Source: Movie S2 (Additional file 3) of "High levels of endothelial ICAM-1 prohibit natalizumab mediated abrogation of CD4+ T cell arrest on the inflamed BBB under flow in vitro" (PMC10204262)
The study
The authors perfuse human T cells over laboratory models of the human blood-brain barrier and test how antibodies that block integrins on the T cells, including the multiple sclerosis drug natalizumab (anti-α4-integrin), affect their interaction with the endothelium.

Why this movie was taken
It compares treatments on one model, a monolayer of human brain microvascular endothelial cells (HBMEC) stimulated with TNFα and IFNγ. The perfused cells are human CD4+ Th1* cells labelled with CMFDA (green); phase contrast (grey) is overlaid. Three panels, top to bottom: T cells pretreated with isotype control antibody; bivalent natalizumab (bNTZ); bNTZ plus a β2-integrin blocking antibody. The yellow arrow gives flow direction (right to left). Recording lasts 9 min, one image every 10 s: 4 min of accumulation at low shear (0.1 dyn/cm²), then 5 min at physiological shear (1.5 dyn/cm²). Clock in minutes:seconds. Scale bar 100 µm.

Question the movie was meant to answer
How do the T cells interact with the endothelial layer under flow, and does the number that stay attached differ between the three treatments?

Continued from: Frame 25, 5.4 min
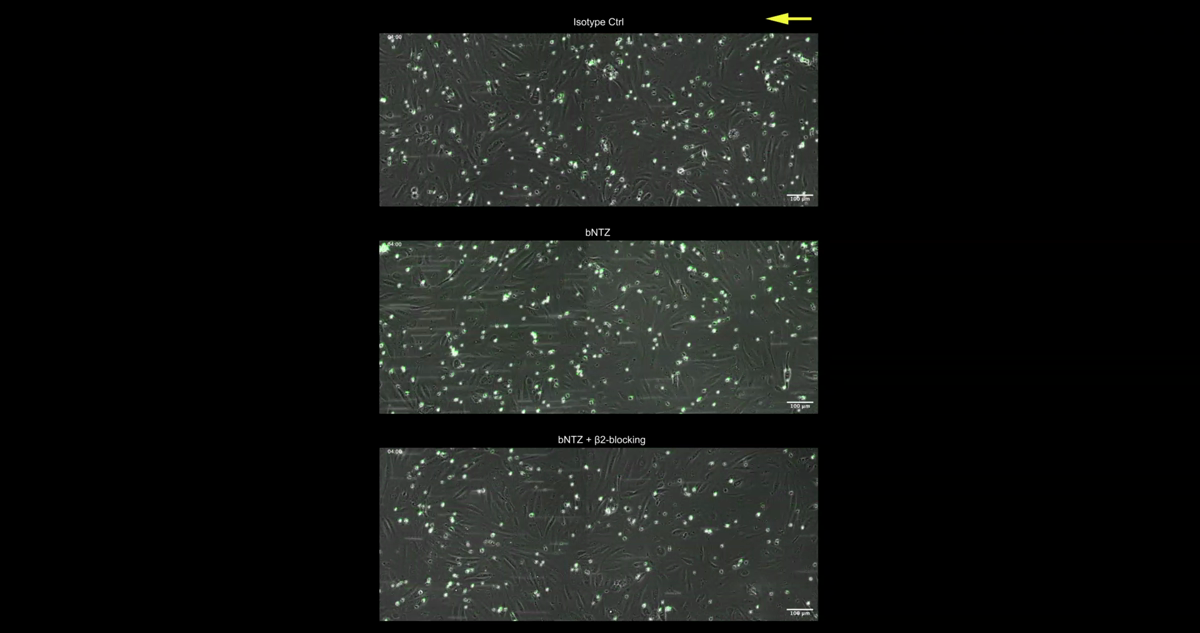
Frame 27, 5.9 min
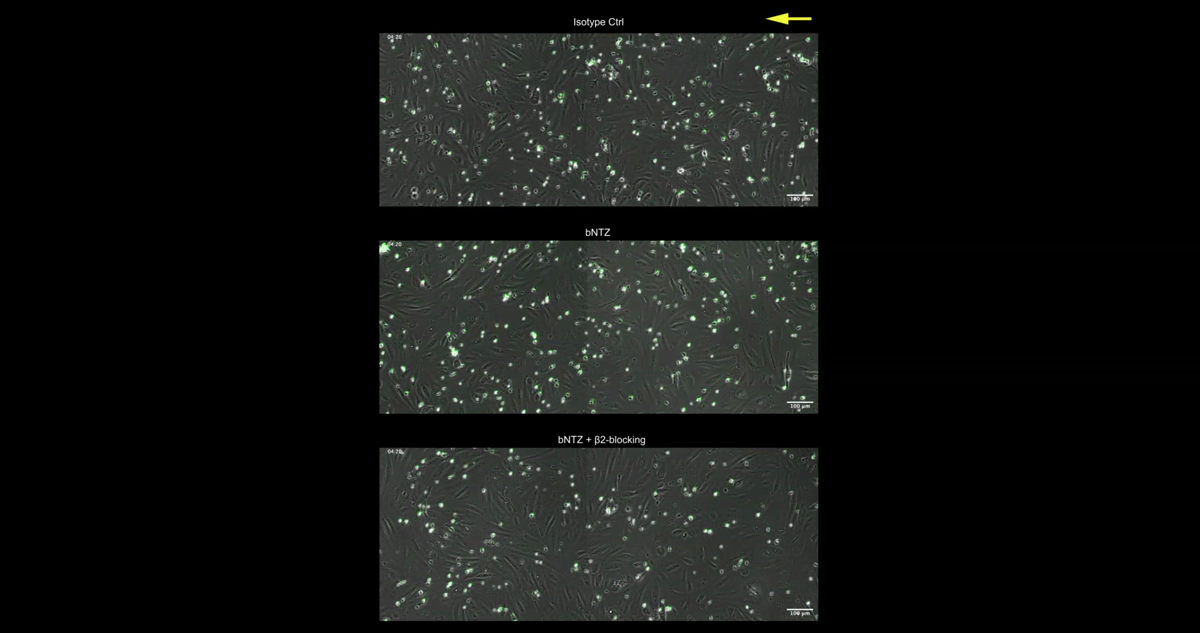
Higher shear has cleared the passing Th1* cells and left a nearly fixed adherent population, so sorting was largely complete within the first seconds of the stronger flow. The streaks at 4:00 are almost gone by 4:10, probably because the suspended cells were washed through or now pass too fast to register. The remaining cells then keep their sites through 4:20, with no loss in the control, slight loss in the blocked conditions, and no obvious rolling.

How long a cell had held at low drag predicts its fate. Of cells that had kept one site for 20 s by 3:50, about four in five are still there at 4:20 with isotype antibody or natalizumab, and about two in three with double blockade. Among the rest it is at most about one in five. Arrested cells thus had load-bearing bonds already, and losing α4 alone does not weaken them detectably; LFA-1 binding ICAM-1 is the likely grip.

The control keeps about 230 cells, natalizumab about 195 and double blockade about 145, although the control had the fewest near the surface before the rise. This supports a β2 contribution. Doubly blocked survivors may use incompletely blocked integrins or other adhesion molecules. Outlines stay compact, but a good share of cells in all three conditions already look darker and ring-like, so flattening is under way.

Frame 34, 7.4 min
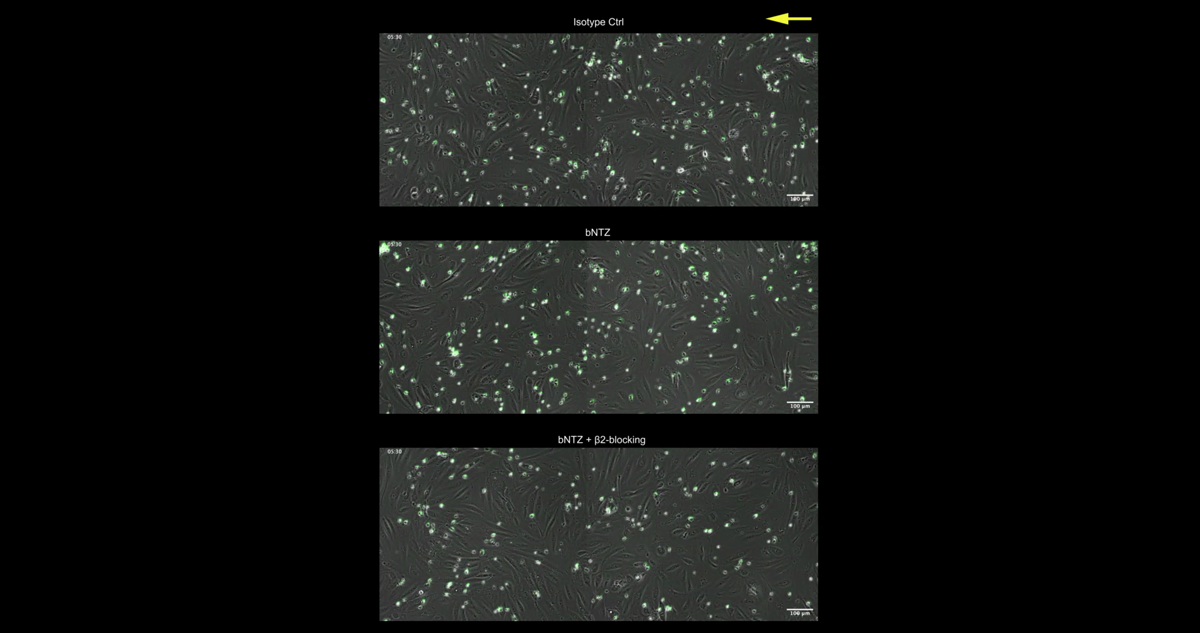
Firmly attached Th1* cells are now moving from simple holding toward spreading and probably early crawling. From 4:20 to 5:30 most cells in all three conditions stay at or within about a cell diameter of their sites, with a typical shift near 5 µm, so the population that survived the rise in shear is stable. Occasional faint streaks are cells passing too fast to be captured.

Cells keep losing their bright centres and becoming ring-like, consistent with flattening. The change is gradual, continues what was visible by 4:20, and includes doubly blocked cells, about two fifths of which are ring-like. The endothelium stays equally sharp, so a focus shift is unlikely. In other work, bound LFA-1 drives actin remodelling that flattens the cell, lowers drag and enlarges the contact; flattening with both integrins blocked suggests that other contacts can support it. A natalizumab-treated cluster also loosens into a rosette of separate cells without washing away, so its members probably have their own grip and are shifting locally.

The doubly blocked survivors remain sparser but hold as steadily as the others. Passive settling is unlikely to explain this. In the study's recording on immobilized ICAM-1 and VCAM-1, natalizumab with β2 blockade leaves almost no cells under the same shear, so HBMEC probably offer further adhesion molecules.

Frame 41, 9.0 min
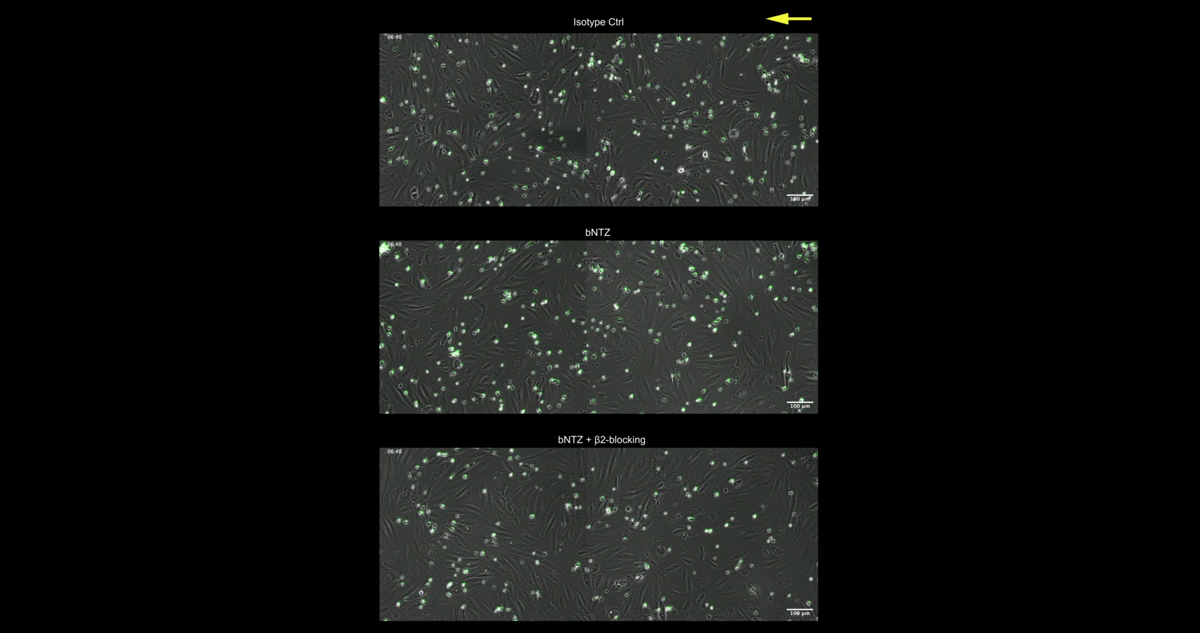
Th1* cells remain firmly arrested, and there is little further loss more than two and a half minutes into the stronger flow. From 5:30 to 6:40 most cells in all three conditions stay near their sites, but small displacements are adding up. Since 4:20 about half of the cells, doubly blocked ones included, have moved more than 8 µm, and roughly a tenth more than 20 µm, while fixed features of the endothelium have not. These shifts have no common direction, which points to slow, confined crawling or shape change and not to rolling. In other work, human CD4+ T cells first crawl against the flow on activated endothelium through LFA-1 and ICAM-1 (PMC6527389); no such bias is visible here. Many cells stay ring-like, consistent with sustained flattening.

Natalizumab-treated cells hold at a density close to the isotype control, about 15% lower in this field, so losing α4 has not caused a delayed collapse of adhesion; LFA-1 is probably sufficient. Doubly blocked cells remain at about three fifths of the control and are not peeling away. Since they were not scarce near the surface before the shear rise, the shortage reflects fewer cells becoming firmly attached more than slow failure of established bonds. Their survivors probably use adhesion molecules beyond the blocked integrins.

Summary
Human Th1* cells settle from weak flow onto cytokine-stimulated brain endothelium, and those that form load-bearing bonds stay when drag rises. From 0:00 to 3:50 cells accumulated in all three conditions. Most exchanged within seconds, but an arrested group grew steadily. By 3:50 about 185 isotype-treated, 145 natalizumab-treated and 100 doubly blocked cells per field had held one site for at least 20 s. With natalizumab, aggregates stopped by 0:10, 1:30, 2:30 and 3:10 and remained.

Shear appeared to rise by 4:00, when the crowd fell by about half in both blocked conditions and by a fifth in the control, whose passing layer had already thinned. Sorting took seconds. Numbers then stayed nearly constant to 8:50, the end of the clip. Attached cells in all three conditions gradually became darker and ring-like, consistent with flattening. They also crawled slowly, typically about 10–12 µm between 4:20 and 8:50, with no common direction. LFA-1 binding ICAM-1 probably holds natalizumab-treated cells, but no bond was imaged.

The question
The movie answers this largely, for one field per condition. T cells touch briefly or arrest, then flatten and crawl locally; sustained rolling was not resolved, and 10 s intervals could miss it. After the shear rise (4:20 to 8:50) about 230 isotype-treated, 195 natalizumab-treated and 145 doubly blocked cells stayed. α4 blockade alone thus had at most a small effect, too small to judge from one field. Adding β2 blockade removed more than a third of the control number. Supply does not explain this: at 3:50 the doubly blocked cells near the surface outnumbered the control. Fewer contacts matured at low drag, about half as many from 1:00 to 2:00, and somewhat fewer of those survived the rise. This movie lacks β2 blockade alone, so it cannot separate β2 from combined effects. In the study's recording on another model, EECM-BMEC-like cells, β2 blockade alone strips most cells, which supports a dominant β2 role.

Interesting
First, doubly blocked cells persist on HBMEC for nearly five minutes of higher shear. On immobilized ICAM-1 and VCAM-1 the same combination leaves almost none, and on the BLEC model few, so ineffective antibody is a less likely reason than other HBMEC adhesion molecules. Confidence is high for persistence and moderate for this reading. Tests: measure antibody saturation on these cells, block selectins or other candidates, and use T cells lacking both integrins.

Second, holding time at low drag predicts resistance. Of cells held for 20 s by 3:50, about 80% remained at 4:20 with isotype or natalizumab and about two thirds with double blockade, against at most about one in five of the others. Bonds that bear the later load are therefore mostly made before shear rises. Confidence is moderate, because cells were matched by position. Test: vary the accumulation time and track individual cells at faster frame rates.

Third, natalizumab-treated aggregates stop abruptly and hold through the shear rise. Shared bonds may help capture, or bivalent antibody may bridge T cells; clumping during preparation is equally possible. Confidence is high for arrest and low for cause. Compare monovalent fragments with bivalent antibody, and filtered with unfiltered cells, scoring clump size.

